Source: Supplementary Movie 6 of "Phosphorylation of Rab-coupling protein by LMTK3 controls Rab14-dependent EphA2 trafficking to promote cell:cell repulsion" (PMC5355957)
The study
The authors ask how the receptor tyrosine kinase EphA2 is trafficked through endosomes in cancer cells, what part Rab GTPases and the effector Rab-coupling protein (RCP) play, and how this relates to cells moving apart after contact.

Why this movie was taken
It is the HGF-treated half of a pair; a companion movie shows cells with the same markers without HGF. H1299 human non-small cell lung cancer cells express GFP-tagged EphA2 (green) and mCherry-tagged Rab14 (red), so yellow means both signals in the same pixels. Cells were on glass-bottomed dishes, 24 hr after transfection. HGF (hepatocyte growth factor, 10 ng/ml) was added about 30 min before filming according to the legends (the methods say 15 min). Single panel, live confocal time-lapse, labelled +HGF. The film covers about 2 min; the frame interval is given as 2 s in the figure legend and 6 s in the methods, and 20 frames fits 6 s better. No clock or scale bar is visible in the frames supplied.

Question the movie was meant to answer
In HGF-treated cells, where are EphA2 and Rab14, how do they move, and to what extent do their signals coincide?

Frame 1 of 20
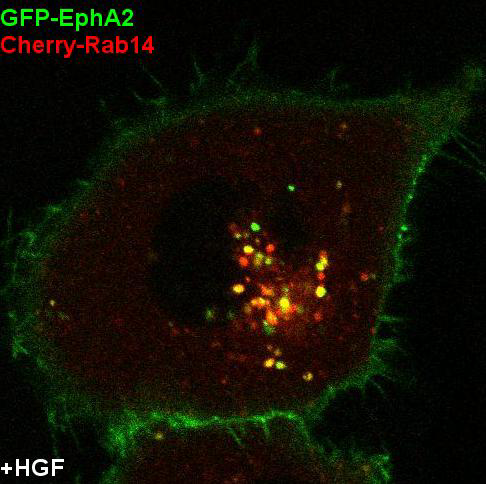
This H1299 lung cancer cell divides its EphA2 between the surface, where the receptor can bind ephrins on a neighbour and trigger repulsion, and endosomes that can recycle or degrade it. Rab14, a small GTPase, cycles between a GDP-bound cytosolic pool and a GTP-bound membrane pool that recruits effectors; in other work it acts in traffic between endosomes, Golgi and plasma membrane, and RCP can bind it. HGF activates the receptor c-Met, which promotes scattering, and the experiment asks whether EphA2 then travels through Rab14 compartments.

About half an hour into HGF, EphA2 outlines the cell margin and its fine protrusions and is strong along the contact with the adjacent cell, where two apposed membranes may add their signal. Inside, EphA2 and Rab14 share many vesicles clustered beside the dark, marker-excluding nucleus, probably the pericentriolar recycling region. Overlap is substantial but incomplete: some vesicles carry mainly EphA2, others mainly Rab14, suggesting distinct or maturing compartments. Rab14 also gives a diffuse cytoplasmic haze, consistent with its cytosolic pool, while only a few small vesicles lie toward the periphery. One frame cannot show which way cargo is moving, nor whether HGF caused this arrangement; that needs the untreated companion.

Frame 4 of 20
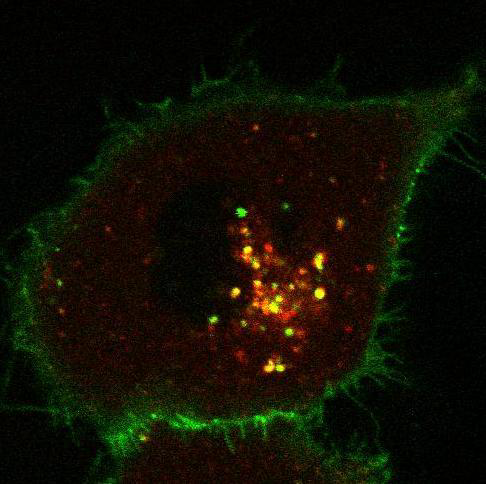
The perinuclear endosomes are rearranging within seconds while their mixed identity holds, as expected if Rab14 stays on membranes that carry EphA2 rather than meeting them only briefly. The larger double-positive vesicles, including the round one on the side of the cluster away from the nucleus and the pair below it, keep both markers and barely move. Smaller carriers in the core reshuffle, and briefly appear as elongated, double-labelled streaks. These could be recycling tubules or vesicles smeared by fast travel during the scan, probably along microtubules. A short chain of vesicles draws together into one elongated body; docking and fusion cannot be told apart here.

One EphA2-rich vesicle at the nuclear edge stays nearly free of Rab14 as it creeps outward from the cluster, supporting a separate compartment. Other spots fade or reappear, probably by leaving the focal plane. Fine protrusions remodel, but the EphA2-rich contact persists: no separation and no clear delivery to the surface yet.

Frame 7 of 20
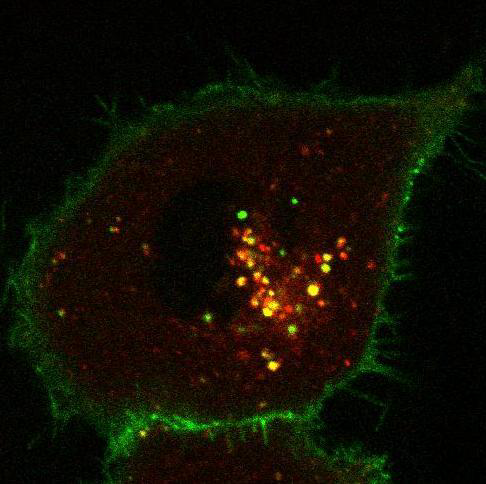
The endosomes carrying both EphA2 and Rab14 keep making close contacts and parting over roughly 18 s (at 6 s per frame), while most keep their mixed identity. On the side of the cluster away from the nucleus, an elongated double-positive body resolves into two round vesicles, each retaining both markers, with a Rab14-rich spot beside them. Tethered neighbours coming apart would explain this, as would fission. Below the cluster, the pair shifts together and now appears as one bright vesicle with a fainter companion, which could be fusion, stacking or one member leaving the focal plane.

The largest double-positive endosome drifts slightly inward, so movement is not uniformly outward. The EphA2-rich vesicle at the nuclear edge now barely moves and still lacks clear Rab14, so its earlier outward creep was not sustained. Small Rab14-positive spots, some with EphA2, appear nearer the periphery, but their origin is unclear and none visibly fuses with the surface. The EphA2-rich cell contact remains intact.

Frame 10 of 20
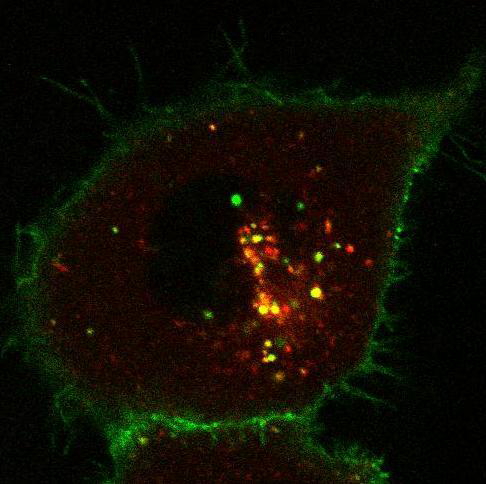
The double-positive endosomes are sorting among themselves rather than emptying to the surface, and their contacts look mostly reversible. Below the main cluster, the bright vesicle and its companion give way to several separate spots with different EphA2-to-Rab14 ratios, which weakens fusion as the explanation for their earlier merger. In the core, three separate double-positive vesicles, including the one resting at the nuclear edge, draw into an arched body for one frame, more likely a row of touching vesicles than a tubule. A compact string of endosomes along the nuclear edge follows; at its end the two brightest vesicles crowd together and then resolve again.

On the far side, the tethered trio breaks up, leaving one vesicle richer in EphA2 than Rab14. It may have shed Rab14 membrane, or a Rab14-rich neighbour may simply have moved off. The Rab14-poor EphA2 vesicle now advances along the nuclear edge, away from the cluster, so it was paused, not anchored. The largest endosome stays nearly still. Long EphA2-bearing protrusions appear at the free edge, while the cell contact holds.

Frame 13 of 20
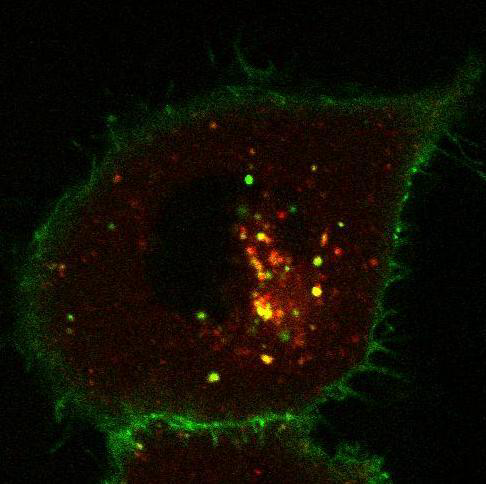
Endosomes carrying EphA2 and Rab14 now travel in opposite directions, so the region beside the nucleus both sends and receives carriers. An EphA2-rich vesicle with some Rab14 leaves the group below the cluster and runs beneath the nucleus in successive same-direction steps over about 18 s, probably pulled by a motor along a microtubule. Its path runs mostly alongside the cell contact and brings it only slightly closer, so it has not delivered receptor there. Meanwhile a strongly double-positive neighbour moves back toward the cluster.

The Rab14-poor EphA2 vesicle continues along the nuclear edge, stepping farther at the end. The two bright vesicles ending the string press into one body, though earlier mergers came apart, so fusion is unproven. The largest endosome stays put while a Rab14-rich patch shifts around its rim, either an attached vesicle or a membrane domain.

Long protrusions at the free edge shorten or leave focus; the EphA2-rich contact holds.

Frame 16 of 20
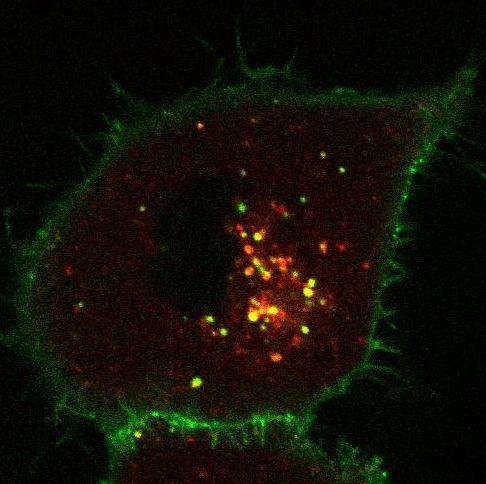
The endosomes are changing partners while some carriers travel. The two bright double-positive vesicles that had pressed together part and end well apart, so that contact was not fusion. An EphA2-rich vesicle closes steadily on the largest endosome, and the two end up touching but still resolvable, probably tethered.

Below the cluster, a double-positive vesicle loses about half its EphA2 signal and much less of its Rab14. It may be sorting receptor away, though a departing neighbour, or defocus while Rab14 was near display saturation, could also explain this. An EphA2-rich vesicle nearby looks sharp and double-positive only in the last frame, so Rab14 recruitment is unproven.

Directed transport also reaches the periphery: a small EphA2-bearing carrier with some Rab14 appears to run about half a nuclear diameter in 18 s, away from the cell contact and roughly parallel to the free margin, without reaching it. The carrier beneath the nucleus slows. The Rab14-poor vesicle at the nuclear edge disappears abruptly, probably out of plane, while another EphA2-rich one sharpens nearby. The contact holds.

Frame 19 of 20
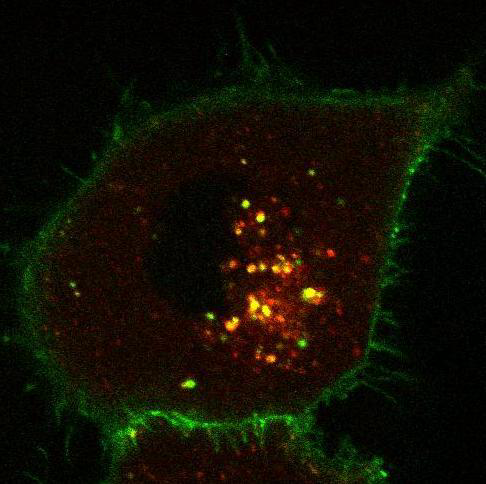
EphA2 and Rab14 remain together on most large perinuclear endosomes, while individual carriers keep exchanging partners and positions. At the nuclear edge, an EphA2-rich vesicle gains Rab14: its Rab14 signal more than doubles while EphA2 rises by about a third, and no Rab14 spot is resolved beside it. Recruitment could explain this, as could an unresolved neighbour; focus alone should raise both alike.

The vesicle touching the largest endosome stays resolvable until the last step, when a single elongated body replaces the pair, with a Rab14-rich region on its outward side. Fusion is possible, but so is stacking: a nearby bright pair merges and separates again within two frames. In the core, endosomes shift from an oblique string into a row pointing away from the nucleus, perhaps sharing a microtubule.

Below the cluster, the EphA2-rich vesicle is Rab14-poor again, so its one-frame overlap was probably a passing or different vesicle. The Rab14-rich vesicle there regains EphA2, so its apparent loss did not last. The carrier beneath the nucleus creeps on, stretched along its path, without visibly delivering EphA2 to the persisting contact.

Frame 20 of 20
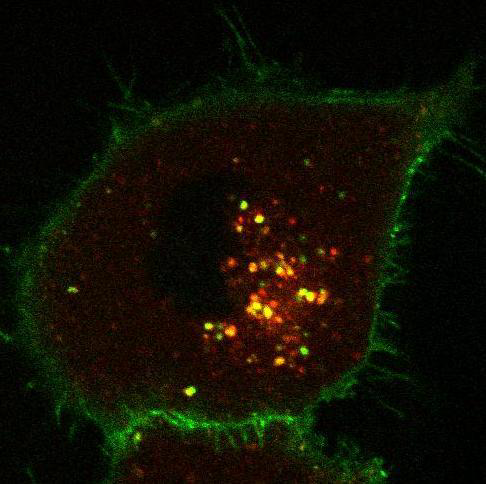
The largest double-positive endosome and its EphA2-rich partner part again within one frame, so their apparent merger last time was probably close apposition below the resolution limit rather than fusion. The Rab14-rich region on their outward side also resolves into a separate vesicle, which argues against a Rab14 domain on the large endosome at this moment. The row in the core largely holds, and the nuclear-edge vesicle keeps the Rab14 it gained.

Below the cluster, the elongated double-positive body gives way to one round vesicle with fainter spots nearby; it still carries more Rab14 than EphA2, though less lopsidedly than before. The carrier beneath the nucleus rounds up and steps toward the cell contact but still stops short. Other vesicles in this region shift the same way while the contact stays put, so directed delivery is not established.

Over about two minutes, EphA2 and Rab14 overlap persistently but partially, with mostly reversible contacts and two-way movement. No surface fusion or cell separation is visible. In the untreated companion cell fewer vesicles carry both markers, which fits an HGF effect, but one cell per condition cannot establish it.

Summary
EphA2 reaches the surface, where it can meet a neighbour's ephrins, and is internalised into endosomes that recycle or degrade it. In other work, GTP-bound Rab14 marks membranes trafficking between endosomes, Golgi and surface, and RCP binds it (PMC3616983). Times assume 6 s per frame. At 0 s, EphA2 lines the margin and cell contact and shares many endosomes with Rab14 beside the nucleus, probably the pericentriolar region. From 18 to 54 s, these endosomes touch, line up and part, mostly keeping both markers, while a few vesicles stay EphA2-rich or Rab14-rich. From about 54 to 72 s, one EphA2-rich carrier with some Rab14 runs beneath the nucleus as a neighbour moves back to the cluster; it then creeps nearer the contact but stops short at 114 s. From about 72 to 90 s a smaller carrier appears to run through the peripheral cytoplasm away from the contact, and from 90 to 108 s an EphA2-rich vesicle at the nuclear edge gains Rab14 signal. The largest endosome stays fairly still; its apparent merger with a partner at 108 s resolves by 114 s. Throughout, the perinuclear pool persists and the contact holds, with no visible surface fusion or cell separation.

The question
Partly answered. EphA2 occupies the surface, the contact and vesicles; Rab14 occupies perinuclear vesicles, scattered small ones and a cytosolic haze (frame 1). They coincide on most perinuclear endosomes, persistently but incompletely: on average about 84% of EphA2 spots there carry clear Rab14 and about 70% of Rab14 spots carry clear EphA2, against 7% or less when one signal is displaced. The untreated companion cell gives about 54% and 30%, with dimmer EphA2 vesicles. That fits HGF bringing EphA2 into Rab14 compartments, but it is one cell per condition, with unknown display scaling and expression. Movement mixes near-stationary endosomes, local exchange of neighbours and occasional directed travel (frames 10–20). Both markers travelling on one vesicle argues against purely chance overlap, though overexpression may inflate it. The movie does not show origin, delivery or RCP dependence.

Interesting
1. Some EphA2-rich vesicles at the nuclear edge carry little Rab14 (one from frame 1 to 14). A second sharpens there by frame 16, and its Rab14 signal then more than doubles by frame 19 and persists in frame 20, while EphA2 rises less. Rab14-poor vesicles could thus be a separate route or an earlier stage. Existence: fairly sure; conversion: unsure, since an unresolved neighbour could add the signal. Test: image Rab5, Rab7, Rab11 or LysoTracker with surface-pulsed EphA2.

2. Double-positive endosomes repeatedly touch and part (frames 7–10, 13–16, 19–20). Tethering or brief exchange could sort receptor without full fusion. Reversible apposition: fairly sure; exchange: a guess. Test: faster simultaneous two-channel volumetric imaging, photoactivated EphA2 transfer and tether depletion.

3. EphA2-bearing fingers project from the contact into the neighbour's territory throughout. A double-positive vesicle also sits on the neighbour's side in every frame, but at one end of the contact, away from the fingers. The fingers could enlarge ephrin–Eph contact or permit trans-endocytosis, known for EphB2 and ephrinB1 (PMC5836524). Fingers: sure; their owner and any uptake: unknown. Test: differently tagged EphA2 in each cell, plus ephrin blockade.

